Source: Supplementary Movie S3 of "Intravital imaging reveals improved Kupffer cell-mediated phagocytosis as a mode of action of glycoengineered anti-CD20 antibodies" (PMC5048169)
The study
The authors use mouse liver transplants, flow cytometry and intravital two-photon imaging to examine how anti-CD20 antibodies act on B cells in vivo, and whether glycoengineering the antibody Fc portion (GA101 has a low fucose content) changes this.

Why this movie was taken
It shows the liver of a living transgenic mouse expressing human CD20 (hCD20Tg), treated with a low dose (0.4 µg) of GA101 (obinutuzumab), a glycoengineered type II anti-human CD20 antibody. A companion movie uses the same dose of rituximab. Green: Kupffer cells (liver macrophages), labelled with anti-F4/80-FITC. Red: B cells, labelled with anti-B220-PE Fab fragments. Both labels were injected intravenously. Single panel; the printed clock runs from 00:00 to 36:49, probably min:s. The exact moment of antibody injection relative to the clock is not stated. No scale bar is visible in the frames supplied. White circles are annotations added by the authors.

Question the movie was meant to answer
How do B cells in the liver behave in relation to Kupffer cells after a low dose of GA101, and does this change over time?

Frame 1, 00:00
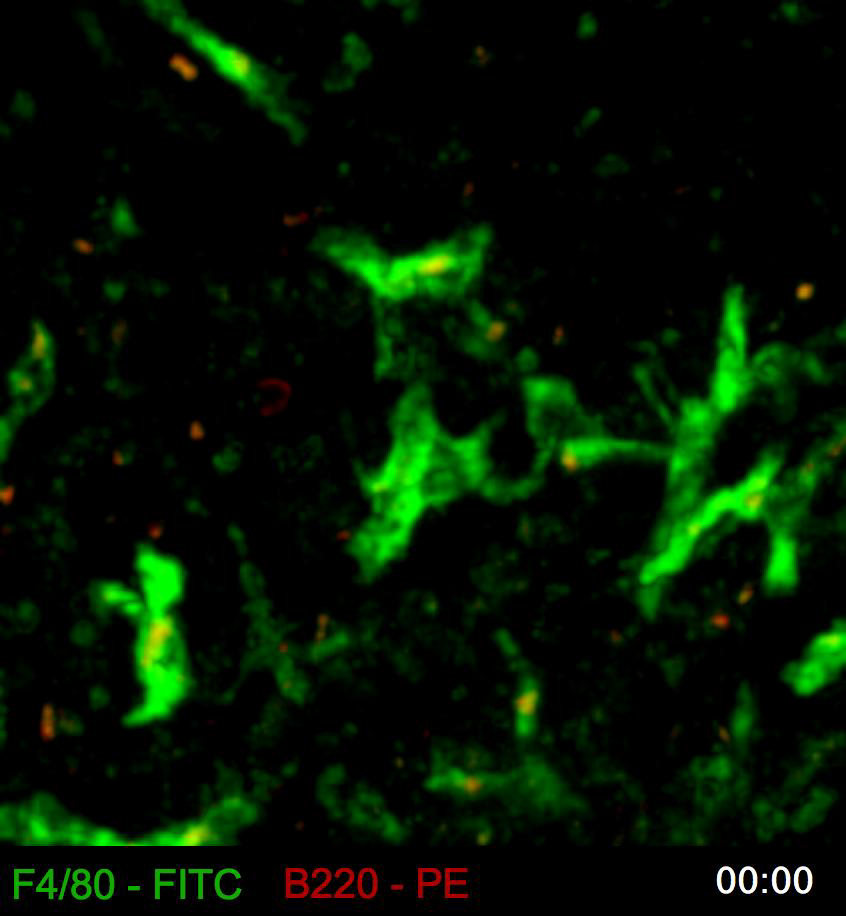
Kupffer cells, the liver's resident macrophages, sit inside the sinusoids, where slow portal blood brings circulating cells within reach of their processes. F4/80 marks them here as elongated, branched bodies that follow the vessels, while the unlabelled areas between them probably hold mostly hepatocytes. B cells normally pass through this network or pause briefly on its walls. GA101 binds human CD20 on their surface and presents its Fc to Fcγ receptors on the macrophages. In other work, this lets Kupffer cells arrest antibody-coated B cells and engulf them. Low fucose strengthens binding to mouse FcγRIV and human FcγRIIIa, so the experiment asks whether a very small dose is enough to cause capture.

At this moment few intact B cells are in view. The clearest candidate is a faint B220 ring, the outline expected of a surface-labelled lymphocyte, lying between the sinusoidal macrophages without touching one. Other B220-channel signals are compact spots, some lying over Kupffer cell bodies or at a process tip. They could be ingested B cell material or taken-up label, but many also carry signal in the F4/80 channel, so autofluorescent granules are possible. A single frame cannot show whether any contact is lasting, so capture is not yet demonstrated.

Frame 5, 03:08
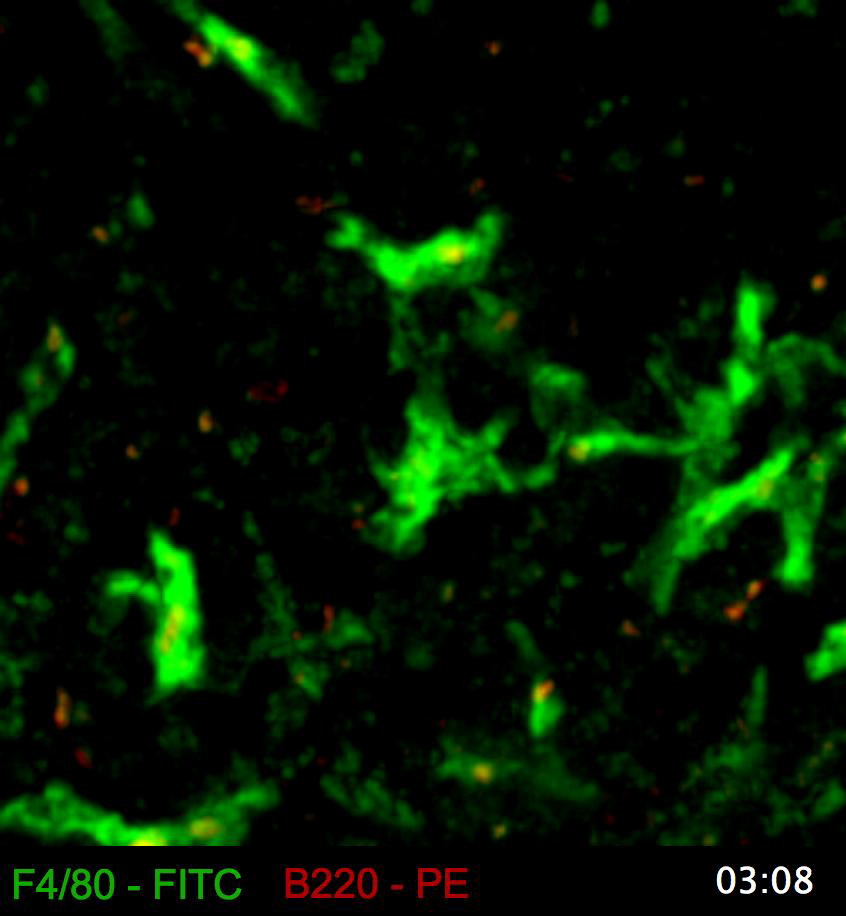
The Kupffer cells remain anchored in their sinusoids and make only slight changes at their process tips, with no sign yet of extension toward a B cell. Once the shared drift of the tissue is discounted, the B220 signal between the macrophages stays within about one cell width for three minutes. It passes from a ring to a compact spot, then to a faint, broken outline. If this is one cell throughout, it is probably adhering to or creeping along the vessel wall, since flowing blood would have carried it away within seconds. A change in focal depth could also alter its outline, and it still touches no F4/80-marked cell.

Another weak B220 signal stays fixed beside the process tip of the upper branched macrophage. It is smaller than an intact B cell and does not move, so it is more likely a B cell fragment or trapped label than a new contact. The dual-channel spots keep their places within or beside macrophages, which favours fixed material, either older phagocytosed contents or autofluorescent granules, over fresh captures.

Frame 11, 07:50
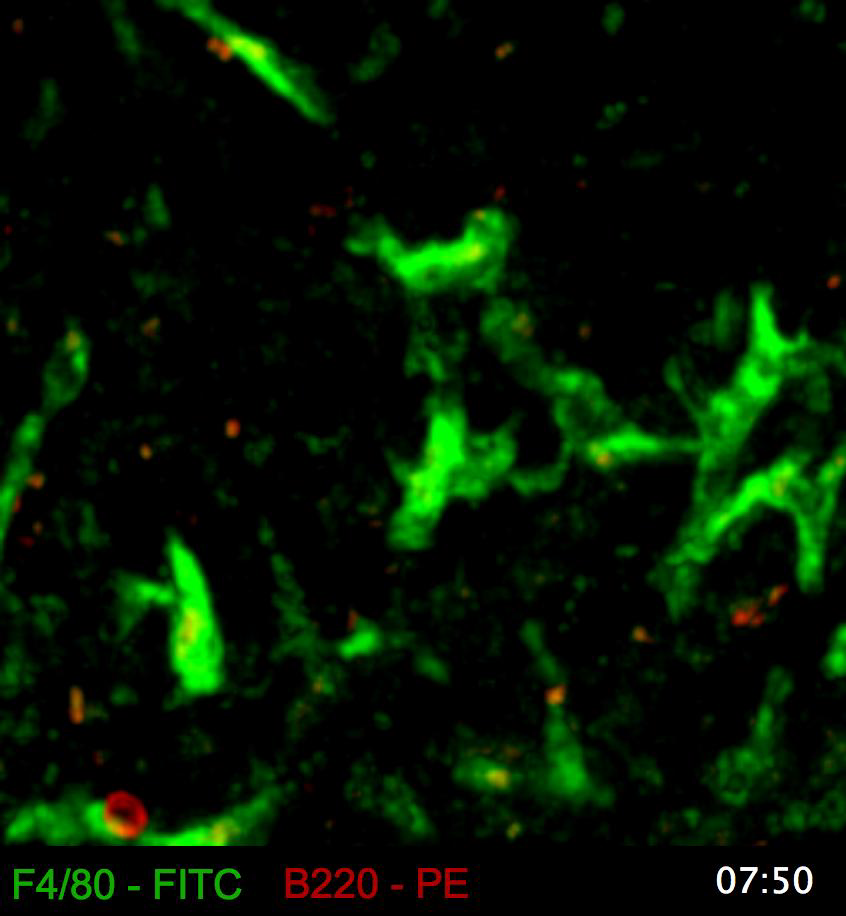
A B cell has now stopped on a Kupffer cell. From 03:55 an intact B220 ring sits on the elongated macrophage at the lower edge of the field, and a ring is still there at 07:50. It is not static: the ring creeps nearly one cell diameter along the macrophage by 05:29, is back slightly more than a diameter at 06:16, partly below the field edge, then creeps the same way again. That is either one B cell reversing or a second B cell following the first over the same path, so a single stay of nearly four minutes is possible but not certain. Slow creeping against flow implies adhesion. The study gives the antibody only after imaging has been set up, and nothing so far shows that it is on board, so ordinary adhesion molecules are the simplest cause. The complete rim, with F4/80 only on the side facing the macrophage, argues against engulfment.

Other B cells are not held. One touches processes near the upper macrophage at 04:42 and is gone 47 seconds later; another appears nearby at 06:16 and also leaves. The B220 signal between the macrophages is last seen as a crescent at 04:42, which weakens the reading of one slowly creeping cell; it may have been successive passers-by. Contact therefore does not always lead to arrest.

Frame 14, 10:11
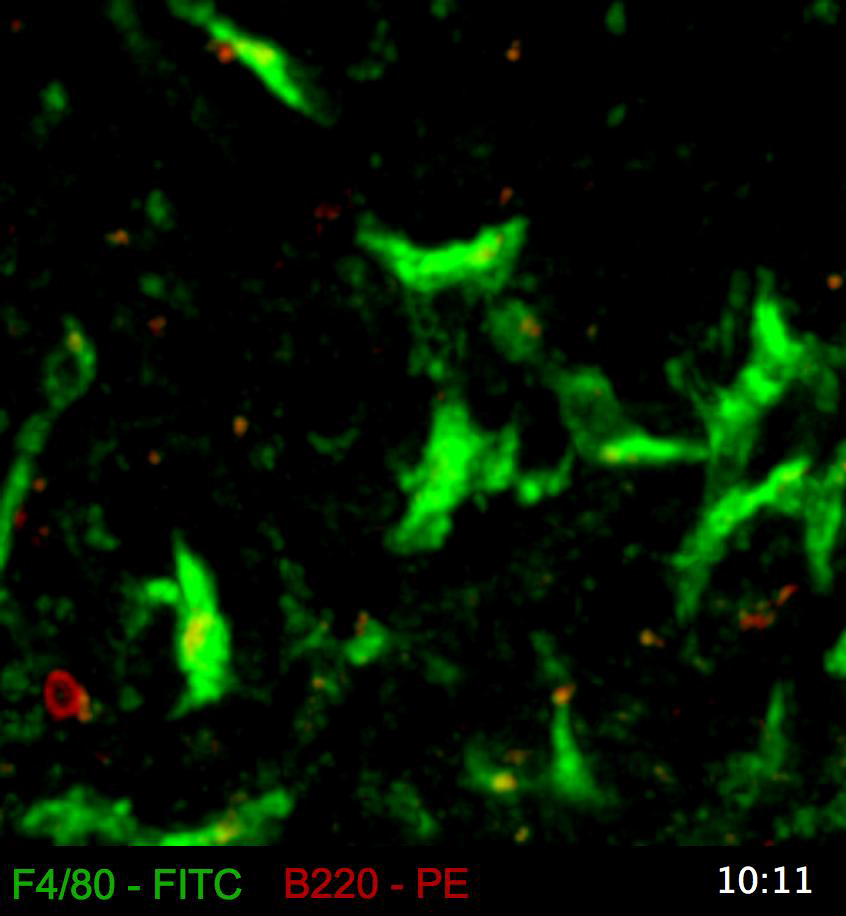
The B cell arrest on the lower macrophage proves reversible. A B220 ring remains there through 09:24, creeping a fraction of a cell diameter between frames toward the macrophage's edge, and by then it is dimmer and less regular. The stay is about five and a half minutes since first contact if this is one cell, or just over three if a second took its place at 06:16. By 10:11 it is gone, and an intact ring lies about two and a half cell diameters away, clear of that Kupffer cell. This is probably the same B cell, released and rolling or pushed along the sinusoid, since the distance covered in 47 seconds is far greater than in its earlier creeping; a newcomer is also possible. The B220 speck beside it was already there, so it is not evidence of shed membrane.

A second B cell touches the central macrophage at 09:24 and is absent 47 seconds later, leaving no obvious new B220 signal inside. Detachment therefore fits better than uptake. Whatever adhesion holds these cells is too weak to resist flow for long, and neither contact leads to F4/80 closing around the B cell.

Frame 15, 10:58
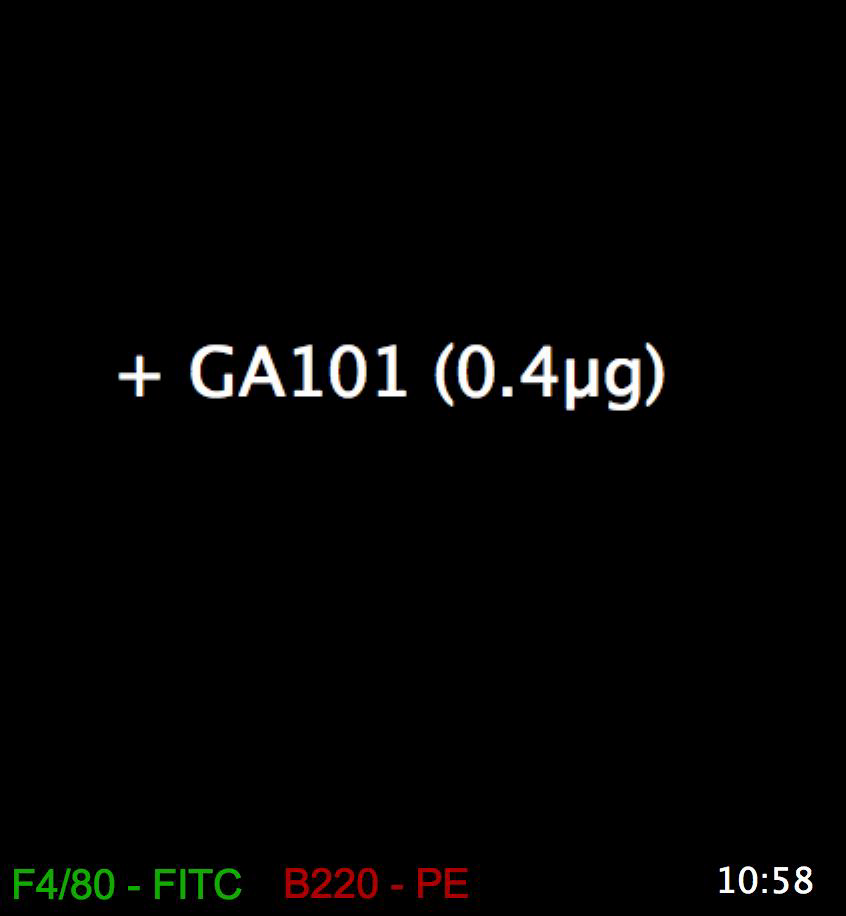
The mouse now receives GA101: the 10:58 frame is a title card reading "+ GA101 (0.4 µg)" and shows no tissue, so it reveals nothing about the cells themselves. It marks the first ten minutes as the untreated baseline. The B cell arrests and releases seen there therefore reflect ordinary adhesion molecules or narrow sinusoids, not antibody.

This gives a useful control. Without the drug, B cells can pause on or creep along Kupffer cells for at least three and perhaps five and a half minutes, then probably leave intact, so a brief contact afterwards will not prove an antibody effect. In the study's high-dose rituximab movie, one B cell stays against a macrophage for nearly seven minutes before any drug without being wrapped, so even a longer pause is not decisive. Injected antibody should mix through the blood within a minute or so and begin coating CD20. If Fcγ receptors on Kupffer cells then engage it, the clearest sign would be F4/80 closing around a B cell, followed by B220 signal enclosed within a macrophage that moves or breaks up with it.

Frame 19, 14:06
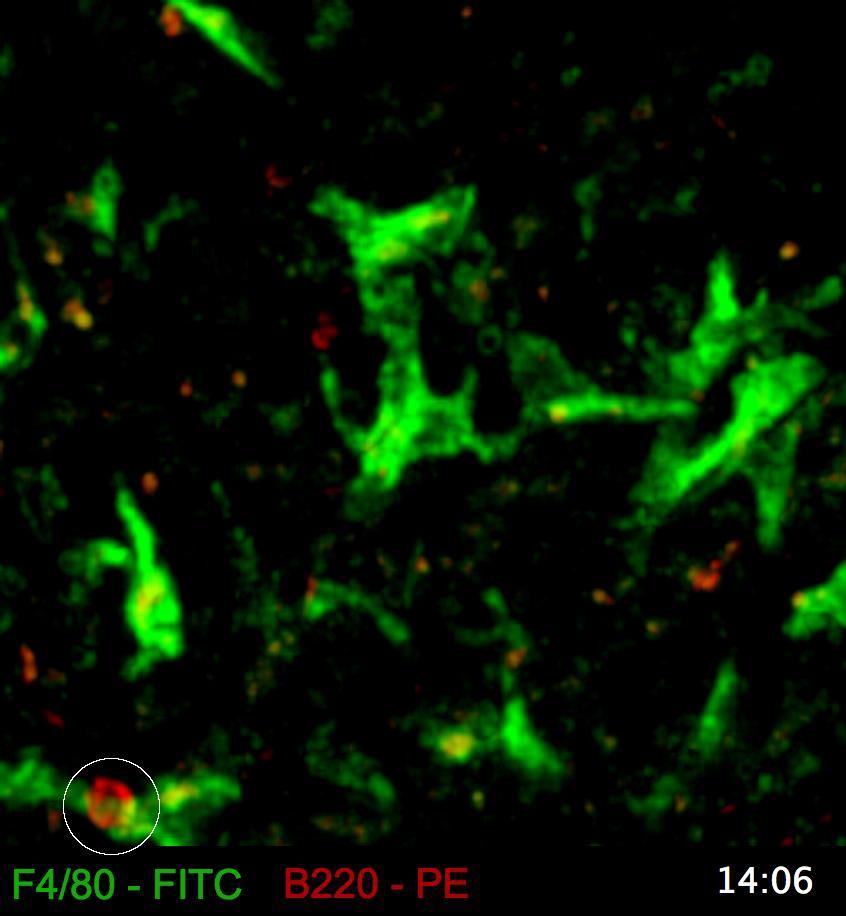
After the antibody injection, an intact B cell lies against a Kupffer cell at the lower edge of the liver field. This is the contact the authors circle. It sits on the same stretch of the same macrophage where B cells docked before treatment, so the site itself favours contact. Its B220 rim is bright and nearly complete, so the cell is not obviously being digested. F4/80 signal overlaps its lower side and part of its interior, which could be macrophage membrane starting to wrap around it, or just one cell lying over the other in depth.

GA101 has probably begun coating CD20, and its low-fucose Fc could now bridge the B cell to Fcγ receptors on the macrophage; in other work FcγRIV is the most abundant of these on mouse Kupffer cells [PMC8620503]. The tissue was hidden from 10:58 to 13:19, however, so neither the arrival of this cell nor the duration of contact is known, and the field returns slightly repositioned. Baseline B cells also paused here, so this contact alone proves no drug effect. The test is whether the B cell becomes enclosed.

Elsewhere, small irregular B220 clumps lie near other macrophages, but none shows clear uptake.

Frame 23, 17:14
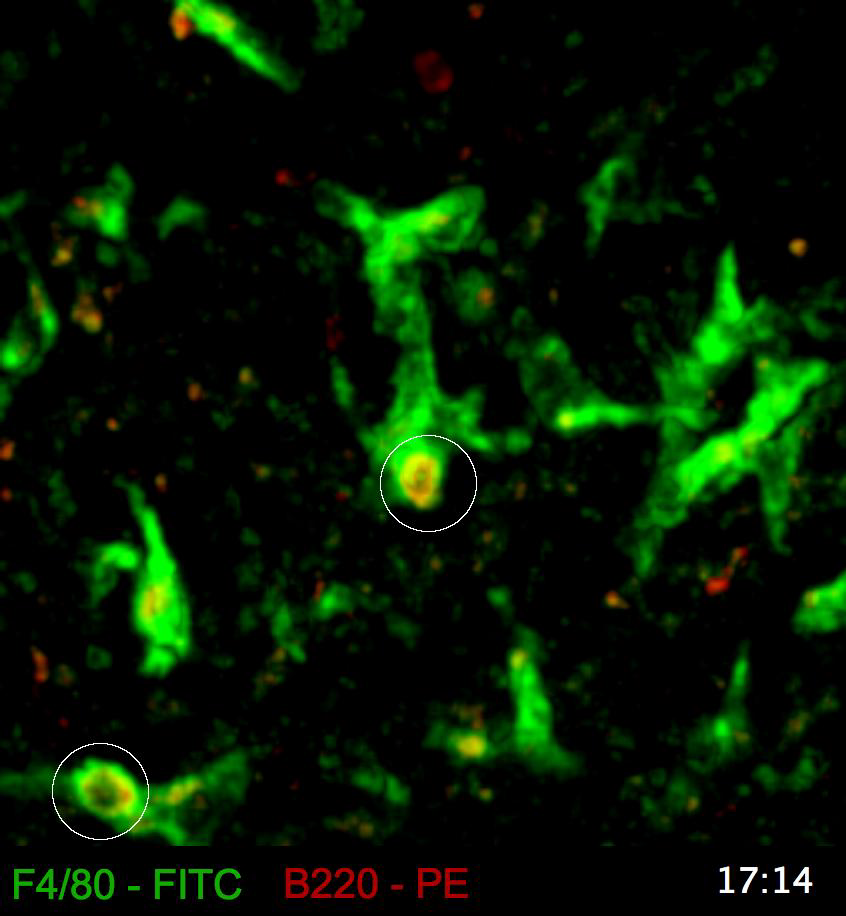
Two Kupffer cells now appear to be engulfing B cells. The lower B cell kept a distinct B220 rim, only partly overlapped by macrophage, through 16:27; by 17:14 F4/80 forms a continuous collar around it. The central macrophage has no B cell at its lower end at 15:40, holds an intact one at 16:27, and surrounds it 47 seconds later. Capture to apparent enclosure therefore took under 94 seconds.

That speed suits Fcγ receptor phagocytosis, in which successive receptors bind antibody and actin drives membrane around the target. GA101 on CD20 is the probable ligand. B220 now coincides with F4/80 because the two membranes lie too close to resolve. Both rings remain whole, so digestion is not evident.

Both changes fall in the same interval, so a focal shift could contribute, but neighbouring macrophages look much the same. Baseline contacts showed no such wrapping. A faint B cell near the upper edge, touching no macrophage, stays unwrapped from 16:27 to 17:14.

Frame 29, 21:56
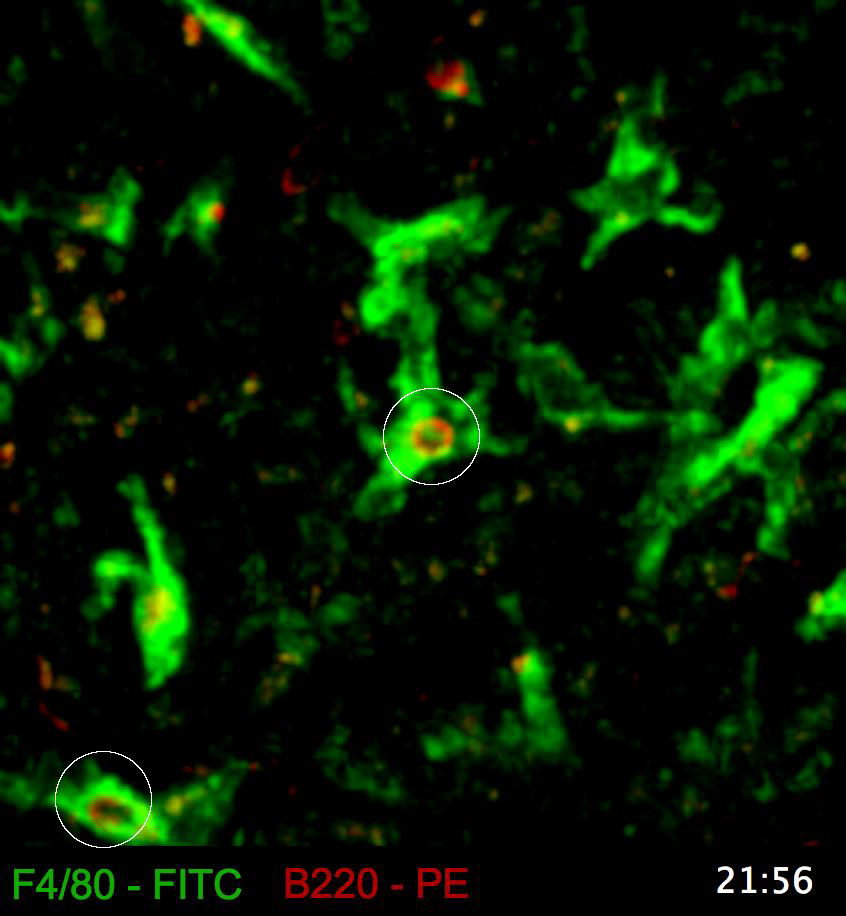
The Kupffer cells keep hold of both B cells, and the central one appears to draw its B cell inward. Between 18:01 and 19:35 this B cell moves about three-quarters of a cell diameter from the macrophage's lower end toward its body, and F4/80 then extends beyond it on all sides. Fcγ receptor phagocytosis would explain this, with actomyosin or motors carrying a new phagosome inward, although the macrophage could also have spread past it. The B220 ring stays whole, so breakdown is not evident.

The lower B cell has now been held for at least 7 min 50 s, longer than the pauses seen before the drug in this field, though its F4/80 collar is the stronger evidence of capture. Its ring has narrowed and flattened, perhaps through compression by the macrophage. Still, one macrophage brightens while another fades, suggesting a change in focal depth that could alter apparent size.

Other B cells still travel freely. A stretched one appears in the space between macrophages at 18:01, about four cell diameters from the captured cell and touching no macrophage. A round one lies about six diameters further on at 18:48, and a fainter ring further still at 19:35, before none is seen. This is probably one B cell rolling along a sinusoid, its stretched outline perhaps smeared by motion; it met no macrophage, so it says nothing about refusal. Near the upper edge, B220 signal persists beside a small F4/80 patch from 18:48, a possible third contact.

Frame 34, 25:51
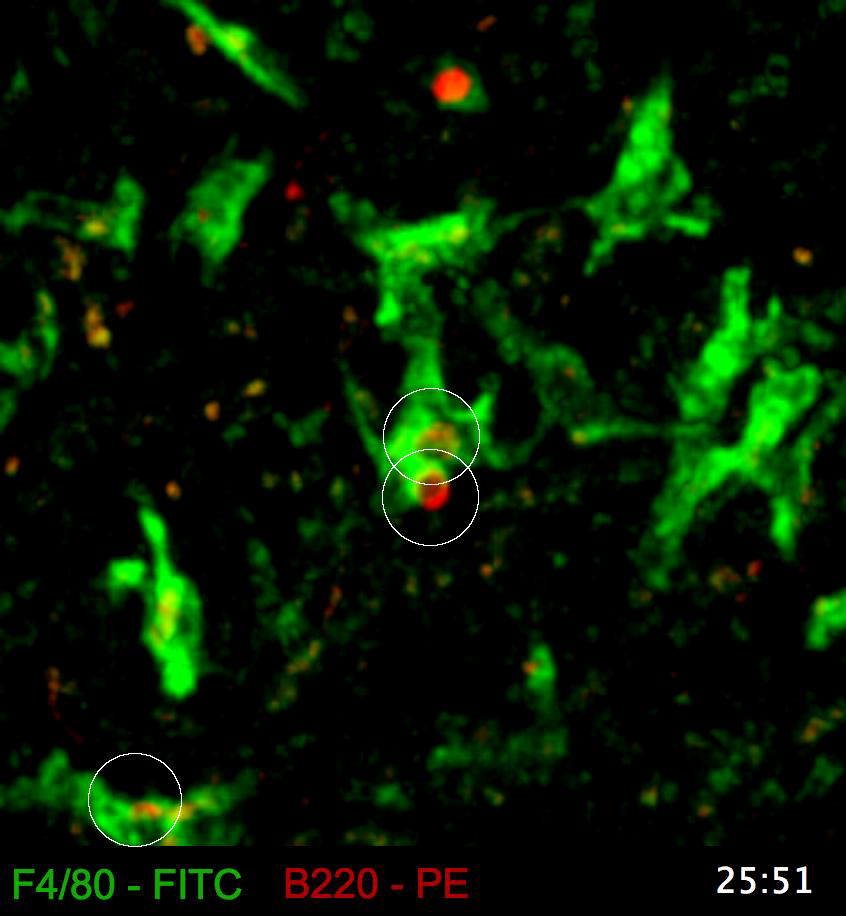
The central Kupffer cell catches a second B cell beside the first. The newcomer is absent at 25:04 and lies at the macrophage's lower end at 25:51, its upper side already overlapped by F4/80, so an occupied macrophage evidently can still bind prey. GA101 bridging to remaining Fcγ receptors is the likely cause, but this contact is too new to call uptake.

The first B cell's ring dims from about 23:30 and is a blurred patch by 25:51, some eight and a half minutes after apparent enclosure. The lower B cell passes from a flattened ring to an arch of B220 over a dark centre, next to dual-channel granules that this macrophage has carried all along. Phagosome maturation, with proteases attacking B220 or its label, could contribute. A slow change of focus is at least as likely, because macrophages at the top of the field have come into view since about 20 minutes while thin processes lower down have faded. Dimming alone is therefore not evidence of digestion.

Near the upper edge, B220 that had been a crescent and small pieces beside the F4/80 patch has been a bright, round, intact B cell since 22:43. If it is the same cell it has been there about seven minutes, and it remains largely free of F4/80.

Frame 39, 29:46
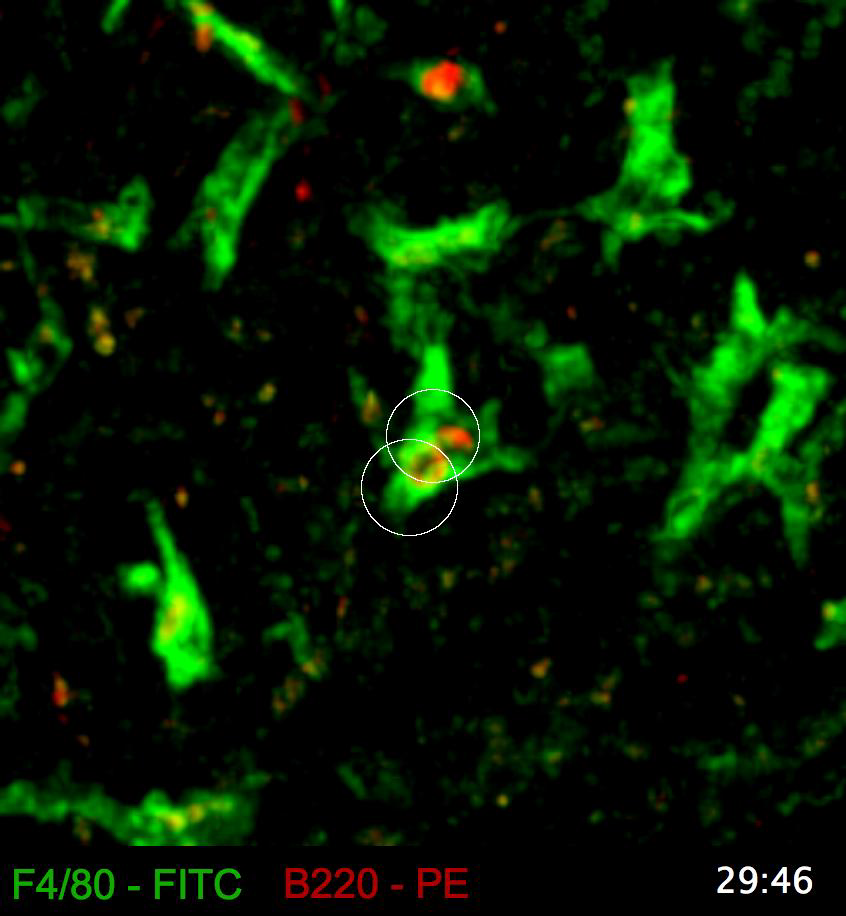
The central Kupffer cell wraps its second B cell as fast as its first. Absent at 25:04 and only partly covered at 25:51, this B cell has F4/80 around its whole rim by 26:38, so arrival to apparent enclosure again took under 94 seconds. The macrophage then draws it inward by a little over half a cell diameter by 28:12, as it did the first, and holds its ring whole through 29:46. Repeating this pace in an occupied macrophage suggests that enough free Fcγ receptors and membrane remain, with GA101 the probable bridge.

The first B cell is displaced rather than destroyed: its curved outline is clear again at 26:38, it shifts sideways by about half a diameter as the second moves in, and by 29:46 it is a compact, bright patch near the macrophage's edge. Squeezing by its neighbour fits better than steady breakdown, with focal depth a possible contributor. The lower B cell's arch of B220 stays visible through 28:12 and shrinks by 28:59. By 29:46 no B cell outline is left, and the small spots that remain lie among granules present before treatment, so they need not be its remnants. Digestion or movement out of focus near the field edge could explain the loss.

Near the upper edge, the round B cell stays beside F4/80, now flanked on both sides, without proven enclosure.

